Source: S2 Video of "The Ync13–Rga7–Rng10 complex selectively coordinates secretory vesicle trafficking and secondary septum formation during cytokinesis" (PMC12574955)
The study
The authors use genetics, live-cell microscopy and binding assays in Schizosaccharomyces pombe to study how secretory vesicles are delivered to, tethered and fused at the plasma membrane of the division site. Rng10 is a coiled-coil protein found at cell tips and the division site.

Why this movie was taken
It is the rng10Δ (Rng10 deleted; printed "rng10D") member of a set with wild-type and ync13Δ cells. Grey signal is Trs120-3GFP, a subunit of the TRAPP-II vesicle-tethering complex, used to follow vesicles. Coloured lines are manual tracks of individual puncta added by the authors, not fluorescence. One middle focal plane was filmed continuously, during contractile-ring constriction according to the matching figure. Cells were grown in EMM5S minimal medium at 25°C. Single panel; the printed clock is min:s, 00:00 to 02:12. No scale bar, cell outline or ring marker is identified in the frames supplied, and the division site is not labelled.

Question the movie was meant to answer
Without Rng10, how do Trs120-marked puncta move over about 2 min, and where do the tracked ones end up?

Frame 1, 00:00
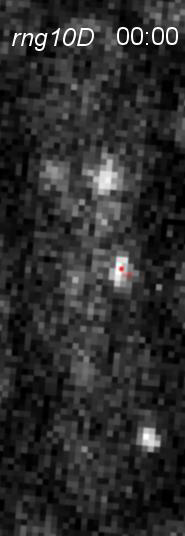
This dividing fission yeast cell has to send membrane and septum-building enzymes to its middle while the contractile ring closes. From other work in this yeast, secretory vesicles leave the late Golgi, are carried largely by the myosin V Myo52 along actin cables, and are tethered by the exocyst, mainly at the furrow's rim, and by TRAPP-II along the furrow, before SNAREs fuse them with the plasma membrane. TRAPP-II also activates Rab11-type GTPases at the late Golgi, so a Trs120 punctum may be a vesicle or a Golgi compartment. Rng10 recruits the F-BAR protein Rga7 to the division-site membrane. Deleting it tests whether vesicles still arrive, stay and are consumed there.

At the start, Trs120 is concentrated in a few discrete puncta above a weak haze, probably cytoplasmic or out-of-focus protein, so TRAPP-II still assembles onto membranes without Rng10. The tracked punctum is bright and compact, and another of similar size lies well away from it along the field. A larger, less sharply bounded patch with a dimmer neighbour could be Golgi or clustered vesicles. With neither ring nor membrane marked, one frame cannot tell whether any punctum is docked, travelling or about to fuse.

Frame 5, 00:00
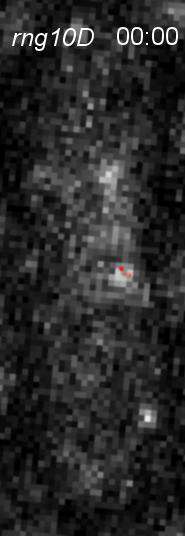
Within less than a second, the Trs120-marked compartments already behave differently. The distant, untracked punctum barely moves at first, then shifts a little more than its own width toward the tracked one over about half a second. So short a displacement could be the start of motor-driven transport, probably by Myo52 on an actin cable, or simply diffusion, so it shows only that loss of Rng10 has not frozen this compartment. Without a scale bar or labelled division site, neither its speed nor its destination can be given.

The tracked punctum shifts by no more than about its own width and stays visible, as expected if it is tethered, or held in crowded cytoplasm, rather than running along a cable. It has not visibly been consumed.

The larger patch and its neighbour stay in place but fade. Compartments tilting or drifting out of the single focal plane, bleaching, or TRAPP-II leaving the membrane could all do this, so the loss is not evidence of fusion.

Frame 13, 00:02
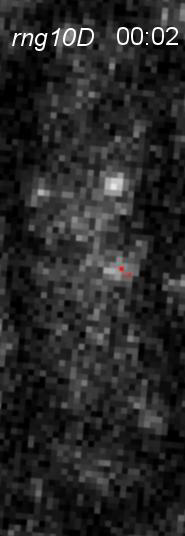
The tracked Trs120 punctum stays where it was, still behaving as if tethered or confined. It remains bright for most of these two seconds, then loses much of its signal at the end without moving off. TRAPP-II could be leaving its membrane, before or during fusion, but a small drift out of the focal plane would look the same. Only a lasting disappearance would favour consumption.

The distant punctum no longer advances: it holds roughly its position while becoming dim and blurred, which suggests defocus, though coat loss is possible. This weakens my earlier inference of motor transport, since its run was brief and did not continue.

On the other side of the tracked punctum, a loose Trs120 patch sharpens into a bright, compact spot and shifts slightly toward it. Probably a Golgi compartment or vesicle cluster is coming into focus, although TRAPP-II recruitment could contribute. Without Rng10, then, TRAPP-II-marked membranes persist nearby, but no delivery to the division site can be identified yet.

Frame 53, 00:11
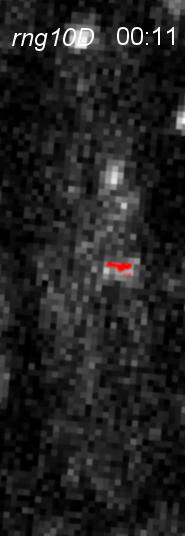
The tracked Trs120 compartment is still held in place rather than being consumed. Its signal returns strongly by 00:04, weakens, peaks again near 00:07 and is still visible at 00:11, so the loss at 00:02 was temporary and should not be read as TRAPP-II release or fusion. Its track now runs sideways by roughly one punctum width and doubles back, without net travel. That fits a vesicle jiggling on a flexible tether or in a confined space, and the repeated brightening probably reflects bobbing through the focal plane. Without Rng10, then, this compartment can stay confined for about 11 seconds, but whether it is tethered to the plasma membrane cannot be seen.

The neighbouring compartment also stays nearby while its outline sharpens and spreads, more like a Golgi element or vesicle cluster than a travelling vesicle. The distant punctum reappears near its earlier position at 00:04 and 00:07, favouring defocus for its earlier dimming, then is lost by 00:09. Since it never reaches the tracked punctum, its loss does not show delivery.

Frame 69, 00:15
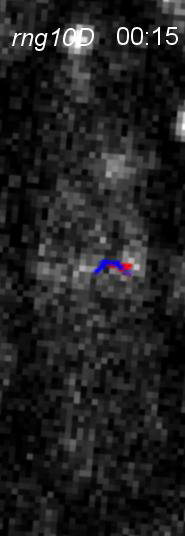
A second Trs120-marked compartment has now been followed where the first was held. The first track had already stopped growing by about 00:10, although Trs120 stayed beside it at 00:11, and its punctum is only faint at 00:12, which could mean fusion, TRAPP-II release or defocus. Given its earlier flickering, fusion cannot be singled out. A new track starts at almost the same spot at 00:13, runs sideways by one to two punctum widths within about a second, then stops growing. The authors score it as a separate vesicle, although the first one brightening again would look similar. Its longer, more one-way path suggests looser confinement than the first.

By 00:15, weak Trs120 signal lies in a rough row across the cell at this level. This is probably the division plane, so both vesicles would be moving along it rather than arriving from afar.

The neighbouring compartment brightens at 00:12, disperses by 00:13 and returns as a diffuse patch, more like a Golgi element shifting in focus than a vesicle being consumed.

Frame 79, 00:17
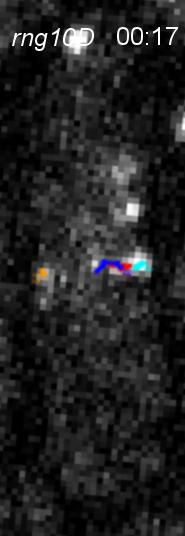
TRAPP-II-marked compartments now appear on both sides of the cell at the presumed division plane, so without Rng10 vesicles, or Golgi elements, still reach this region. Near one side, just beyond the earlier tracks, a Trs120 punctum sharpens late in 00:15. It stays bright through 00:17 with only a short track, as expected if it is tethered or confined. At the opposite side, a diffuse patch condenses, briefly stretches along the cell's long axis at 00:16, then becomes a tracked punctum that has weakened by 00:17. The stretch could be a vesicle moving along an actin cable or two overlapping compartments; the weakening is too brief to call fusion. The paired positions strengthen the division-plane reading, since a middle focal plane would cut the furrow at two sides.

The neighbouring compartment brightens at 00:15–00:16, then dims as a compact punctum appears between it and the division plane. That could be a vesicle leaving a Golgi element, but no connecting path is seen and the punctum then holds still, so it may simply have come into focus.

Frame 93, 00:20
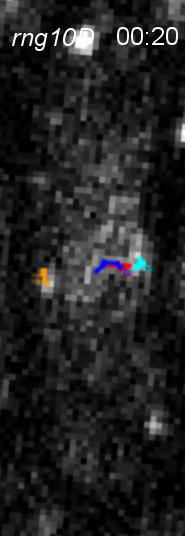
Both compartments at the presumed division plane stay confined, which suggests that vesicle capture there does not strictly need Rng10. The tracked Trs120 punctum near one side stays bright until about 00:17, then flickers, its track knotted within roughly one punctum width, and Trs120 still borders the track at 00:20. After about four to five seconds of visible dwell it has not been consumed.

The opposite punctum flickers more strongly: dim since 00:17, it brightens again late in 00:19 and its track steps about one punctum width along the cell's long axis. Its earlier weakening was therefore probably defocus, not consumption. Between the two sides, diffuse Trs120 begins to rise late in 00:19, so membranes probably lie along the plane as well as at its edges.

The compact punctum beside the Golgi-like compartment blurs almost at once, and by 00:18 diffuse signal briefly spans from that compartment toward the division plane before dispersing. Out-of-focus vesicles or a stretched Golgi element could produce this; no single vesicle can be followed across. Farther away, a faint punctum sharpens at 00:20 with little travel, probably coming into focus.

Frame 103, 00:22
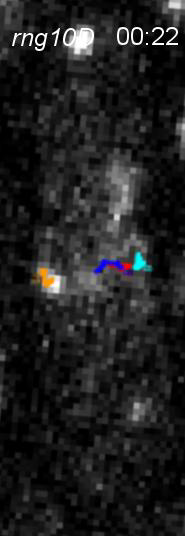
The vesicle opposite the earlier tracks is still held at the presumed division plane without Rng10. Its Trs120 signal is bright again through most of this interval, and its track bends inward by less than one punctum width. About five seconds after tracking began it has not been consumed, which fits loose tethering. Diffuse Trs120 now also fills the stretch between the two sides, well above its level at 00:16, so TRAPP-II-marked membranes are not restricted to the plane's edges.

On the other side, Trs120 signal persists beside the most recent track until about 00:22, when it weakens; a loss this brief cannot be called fusion.

The Golgi-like compartment sharpens late in 00:20, then a broken line of signal reaches diagonally from it to the division plane at 00:21 and disperses within a fraction of a second. A similar bridge at 00:18 makes a recurring route, perhaps vesicles along an actin cable, more plausible, but no single vesicle can be followed across. The distant punctum drifts about one width toward the plane while dimming, too little to show delivery.

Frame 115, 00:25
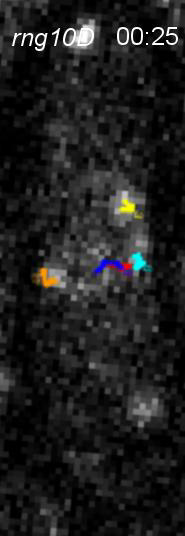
Without Rng10, TRAPP-II-marked membranes still gather near the presumed division plane, and those already there remain confined. The Golgi-like compartment, elongated at 00:22, resolves by 00:23 into two Trs120 spots, and the authors begin tracking the one nearer the plane at 00:24. It moves only about its own width and ends as a broad, brighter patch, while its partner fades by 00:25. This could be a vesicle budding from a Golgi element, but two overlapping compartments shifting in focus fit equally well, and nothing is seen reaching the plane.

At the plane, the vesicle near these tracks has not been lost: its track is extended slightly at 00:24, with Trs120 signal beside it, some nine seconds after tracking began. The opposite vesicle stays bright through 00:23, then dims in place but remains visible at 00:25, so neither has clearly fused. The distant punctum barely moves, giving no sign of delivery from that side.

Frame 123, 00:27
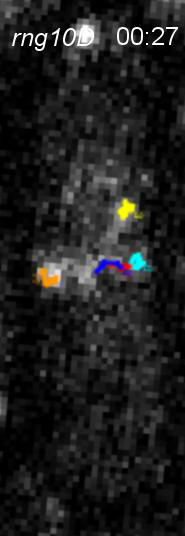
Without Rng10, TRAPP-II-marked membranes remain spread across much of the presumed division plane, not just its two sides. The diffuse Trs120 between the sides, present since about 00:20, dips briefly around 00:25 and by 00:27 is at its strongest yet, forming a broken band with the confined vesicle on the side opposite the most recent plane track. No approaching punctum precedes this peak, so vesicles or a Golgi element probably moved into focus there. Whether they lie at the furrow's rim or in cytoplasm inside the ring cannot be seen.

That confined vesicle brightens again at 00:26 and stays bright about ten seconds after tracking began, so its dimming at 00:25 was not consumption.

The tracked Golgi-side compartment jiggles within about its own width, then weakens by 00:27 while a faint streak extends toward the plane. This third bridge modestly strengthens the case for a recurring route, but no vesicle can be followed along it. The distant punctum fades in place by 00:27, again without delivery.

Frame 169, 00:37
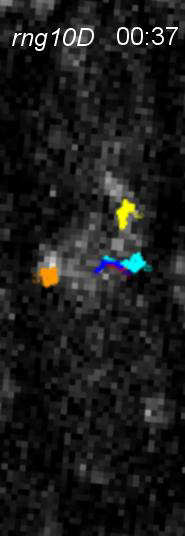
The near-side track at the presumed division plane loosens after about 14 seconds of confinement. Between 00:29 and 00:31 it runs inward along the plane by about two punctum widths, over the earlier paths, then stops growing. Without Rng10, then, a held vesicle may still slide along this region, perhaps because its tether is weak or flexible. No bright punctum can be seen making the move, though, and the track ends against the diffuse band between the sides, so it may have jumped to another compartment, and fusion cannot be called.

The opposite vesicle is held more firmly: its track only fills in, and bright signal persists beside it at 00:35 before dimming by 00:37, about 20 seconds after tracking began. The band between the sides fluctuates but persists through 00:37, so Trs120-marked membranes dwell along the plane for at least 15 seconds.

The Golgi-side track lengthens about one width toward the plane by 00:28, then stalls. It had therefore not ended at 00:27, as its fading suggested. Trs120 reappears between its end and the plane as a broad patch at 00:33 and a compact spot at 00:37. This keeps a recurring route plausible, but the gaps prevent linking these signals as one arriving vesicle.

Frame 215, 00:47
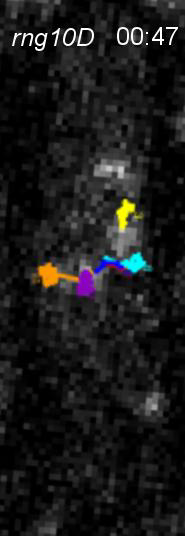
Without Rng10, the fate of a vesicle long confined at the presumed division plane remains open. The opposite vesicle is held for nearly 30 seconds and dims; then, just before 00:47, its track steps inward by more than two punctum widths within about half a second. Its tether may have failed, letting it slide along the furrow. A switch to another vesicle is at least as likely, because at 00:45–00:46 one Trs120 spot sits at the old site while another already lies inward, next to the central vesicle where the new segment ends.

That central vesicle has been tracked from about 00:40 between the two sides. It wanders along the cell's long axis by about one punctum width until 00:44, then its track barely grows. Diffuse Trs120 remains beside it, so fusion cannot be called.

The Golgi-like compartment compacts, stretches toward the plane at 00:42, then compacts again and spreads sideways, while separate Trs120 signal nearer the plane intensifies. Supply from the Golgi is plausible, but no vesicle is seen crossing. A distant punctum reappears without net approach, so its earlier fading was probably defocus.

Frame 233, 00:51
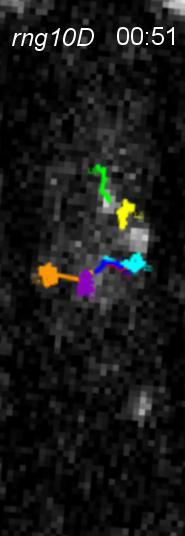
A vesicle-like carrier now makes a resolved run toward the presumed division plane, suggesting that directed transport persists without Rng10. The Golgi-like compartment stretches away from the plane at 00:48 and reforms by 00:49. At 00:50 a small Trs120 punctum is tracked at its plane-facing edge, while diffuse signal lingers behind it. The punctum starts slowly, then covers about two punctum widths toward the plane by 00:51. A nearly one-way run that speeds up fits Myo52 hauling a vesicle along an actin cable. The fading signal behind it could be the parent Golgi element, but the whole compartment may have moved or gone out of focus, so budding is not shown.

The punctum is still short of the plane, so arrival and tethering remain unseen. Closer to the plane, next to the near side, the broad Trs120 patch brightens and compacts from 00:49 and is at its brightest at 00:51, without a visible arrival to explain it. Tracks at the plane do not grow, and the distant punctum flickers without approaching.

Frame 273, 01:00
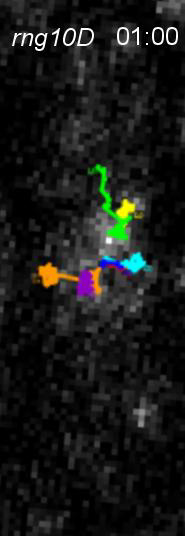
The carrier's run toward the presumed division plane ends in capture or stalling, so without Rng10 directed movement gives way to confinement just short of the vesicles already held there. It covers about another one and a half punctum widths by 00:52, bending to where the earlier Golgi-side track stalled. It then doubles back slightly and wanders within about one to two widths until 01:00. A tether could have caught it, or Myo52 could have let go of its cable. Where it set out, no Golgi-like compartment reappears by 01:00. That favours the whole compartment having moved, or been lost from focus, over a vesicle leaving a stable parent.

The bright patch beside the near side stays compact until about 00:53, then spreads back toward the carrier's end and merges with its signal. A bright Trs120 spot still sits at the track's edge at 01:00, so the carrier has not clearly been consumed, though the merging makes its identity uncertain.

The opposite vesicle's track passes the central vesicle by 00:52 in a step of about one width, then turns along the cell's long axis by 00:57 and barely grows. This could be sliding followed by loose re-capture, but the jumpy path makes a switch between vesicles just as likely. The distant punctum flickers without approaching.

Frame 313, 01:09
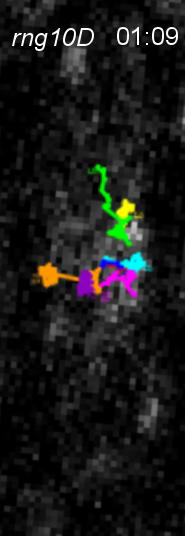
Without Rng10, vesicles at the presumed division plane remain mobile along it. A newly tracked Trs120 punctum starts around 01:02, where the central and opposite vesicles' tracks lie, and crosses toward the near side. Most of its first crossing is covered by 01:04, when the punctum is bright. It then slows, reverses and wanders near where the first vesicles were held, ending with a turn along the cell's long axis by 01:09. This fits a short slide, perhaps on actin or after a tether let go, followed by loose re-capture. Because bright Trs120 lay beside the central vesicle at 01:01, the newcomer may be one of those earlier vesicles renamed, so their stalled tracks do not show fusion.

The carrier's track gains a short step toward the plane by 01:01, then stops. The bright spot at its edge at 01:00 is gone by then, but Trs120 brightens strongly beside the track's end from about 01:07 to 01:09, so consumption remains unproven. On the far side of the plane, a weak untracked punctum is now visible close to it and moves little. The distant punctum brightens, then dims without approaching.

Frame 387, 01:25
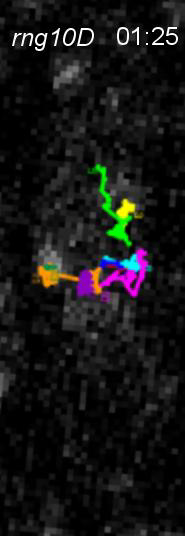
Without Rng10, Trs120 now clears from the near side of the presumed division plane and from beside the carrier's track end, the best candidate so far for vesicles being consumed. The near-side track jumps nearly two punctum widths along the cell's long axis just after 01:09, toward the bright spot beside the carrier's end, moves partly back by 01:12 and stops. The jump happens within a fraction of a second, so it may join two compartments. That spot fades between 01:10 and 01:12. Signal at both places falls to less than half of its 01:05–01:09 level by about 01:15 and stays low to 01:25, unlike the earlier flickers. Other puncta in the cell remain sharp while it falls, and bleaching is slow by now, which argues against a general focus change. Fusion with TRAPP-II release fits; local departure from the focal plane is not excluded.

Across the plane from the former Golgi-like compartment, the untracked punctum sharpens around 01:14–01:17, stays within about one width, drifts slightly inward and blurs at 01:25. Trs120 then brightens where the opposite vesicle was long held, and a new short track begins there from about 01:24. Capture therefore probably recurs at that site, although no approach is resolved. The distant punctum moves about three widths away from the plane by 01:19, then is nearly lost.

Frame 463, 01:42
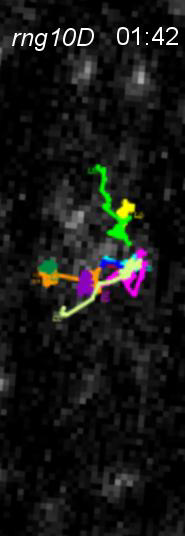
Without Rng10, a carrier now completes the clearest tracked delivery, from the side of the presumed division plane away from the former Golgi-like compartment. The untracked Trs120 punctum on that side, blurred at 01:25, is compact again by 01:26 and waits in place until 01:30. It then leaves: no bright punctum remains where it sat, and the authors' track, begun at 01:29 with a small hook, runs diagonally into the plane and along it to the near side by about 01:32, four to five punctum widths in roughly 1.5 seconds. The whole compartment therefore appears to set off, rather than a vesicle budding from one that stays. This nearly one-way burst after a long wait suggests Myo52 engaging an actin cable, perhaps followed by sliding along the furrow, although the punctum is faint during the run.

The track then knots within roughly one to two punctum widths where the first vesicles were held, so that capture site is probably reused. It barely grows after about 01:35, but the overlay hides the vesicle, so fusion cannot be called.

The newly tracked opposite vesicle also stays confined, its compact track filling in mostly by 01:36. On the former Golgi-like compartment's side, short of the plane, a Trs120 patch condenses into a bright spot at 01:34 and spreads again, without a resolved departure.

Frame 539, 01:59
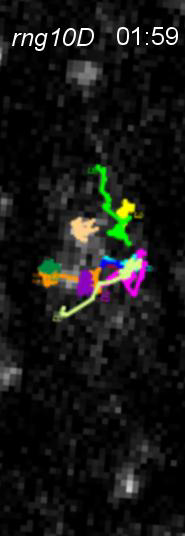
Without Rng10, a Trs120 carrier makes the longest directed run of the movie, yet it too is lost short of the presumed division plane. Resting far out on the former Golgi-like compartment's side at 01:42, this untracked punctum sets off at about 01:43. It moves almost straight toward the plane for some seven punctum widths in about 3.5 seconds, as expected for Myo52 on an actin cable. It slows where the earlier Golgi-side track stalled, fades there from 01:47 and is not seen reaching the plane.

Nearer the cell's other side, diffuse signal, split into two lobes at 01:45, condenses into a bright spot by 01:47, where a new track begins. The track fills in within one to two punctum widths, spreading sideways from about 01:53 with no net run toward the plane. This fits a vesicle loosely tethered or caught in crowded cytoplasm between actin-driven runs, but the broad signal around it could equally be a Golgi element. Trs120 around the track is weak by 01:59, too briefly to call fusion.

Tracks at the plane do not grow, though Trs120 rises between the opposite and central vesicles from about 01:47, roughly doubles by 01:53 and persists unevenly. A distant punctum sharpens about three widths beyond the earlier distant position and stays in place, more like a resident Golgi compartment than a delivery.

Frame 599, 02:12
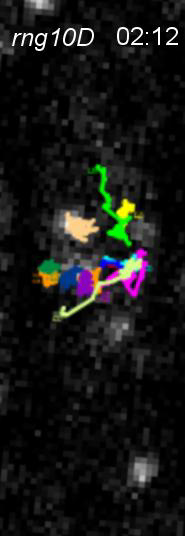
Without Rng10, the movie ends with vesicles still being caught and held at the presumed division plane rather than visibly consumed. The Trs120 signal between the opposite and central vesicles, already strong, sharpens into a spot at 02:01 and is tracked from about 02:02. It stays within roughly one punctum width until 02:10, then shifts by up to about one width along the plane by 02:12. This fits loose tethering followed by a short slide. No approach is resolved, so its source is unknown.

The compartment short of the plane persists about 25 seconds after tracking began: bright Trs120 borders its track, which widens away from the near side at 02:10–02:12. Its weakening at 01:59 was therefore not consumption.

Across the plane, a diffuse patch sharpens from about 02:08 into a compact punctum by 02:10, without a clear run inward. Overall, directed delivery and confinement survive loss of Rng10, but no fusion is demonstrated. Whether capture or fusion is less efficient requires comparison with wild type.

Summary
In fission yeast, Myo52 carries secretory vesicles along actin cables to the division site, where TRAPP-II and the exocyst help tether them before fusion (PMC4833314). Trs120 marks TRAPP-II on vesicles and some late-Golgi elements. Without Rng10, Trs120 still assembled into discrete puncta. The first tracked one stayed confined for about 10 s, and by 00:17 puncta sat on both sides of the presumed division plane, with a diffuse band between them from about 00:20. One opposite the first group was held for nearly 30 s before its track jumped inward at 00:47, possibly to another vesicle. A carrier ran toward the plane at 00:50–00:52 but stalled short of it. Around 01:10–01:15 Trs120 cleared from the near side and from beside that carrier's end, and stayed low to 01:25. The clearest tracked delivery came when a punctum that had waited across the plane crossed to the near side at 01:30–01:32. The longest directed run, untracked, at 01:43–01:46, faded short of the plane. Late compartments were again confined, one short of the plane from 01:47 and one at it from 02:02. Signals often dimmed and returned, so most apparent losses were probably defocus, with bleaching halving the background in the first minute. No fusion was shown.

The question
The movie answers the question partly. Without Rng10, tracked puncta mostly jiggle in confinement, with occasional directed runs or slides. Of 12 tracks, nine end at the presumed division plane (02:12) and three end short of it on the former Golgi-like compartment's side. The track reaching the near side by about 01:32 best supports delivery.

Several tracks here keep growing for about 10 to 40 s. In the matching wild-type movie, tracks grow for only about 1–5 s and several are long runs along one side of the cell. Earlier work found that wild-type Trs120 puncta stay about 8 s at the division site (PMC4833314). This suggests that transport continues without Rng10 while tethered vesicles are slower to be consumed, but it compares one cell with one cell, and tracks were chosen by hand.

Final fates stay uncertain: the overlay hides vesicles, one focal plane loses them, some tracks may switch between vesicles, and neither membrane nor ring is marked.

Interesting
1. Three tracked Trs120 compartments stall two to three punctum widths short of the plane (from 00:24, 00:52 and 01:47), and the untracked carrier fades in the same zone at 01:47. This could be a holding zone where cables end, vesicles wait or Golgi elements sit. Confidence is low to moderate. Imaging Trs120 with a late-Golgi marker such as Sec72 and with actin cables, in wild type too, would test it.

2. Capture recurs at the near side (from 00:00, 00:15 and 01:32) and at the opposite side (00:17, 01:24). Lasting tether sites at the furrow could explain this, but so could the focal plane cutting the ring at two points. Confidence is moderate for recurrence and low for fixed sites. Fast volumetric imaging with exocyst and ring markers would separate these.

3. The loss of Trs120 at the near side and the carrier's end around 01:10–01:15 lasts at least 10 s while other puncta stay sharp. This could be fusion with TRAPP-II release, or vesicles leaving the focal plane. Confidence is low. Following Trs120 together with a vesicle cargo such as Bgs4 and a plasma-membrane marker would tell them apart. The apparent slides along the plane (00:29, 00:47) are largely single-step jumps and need the same test.

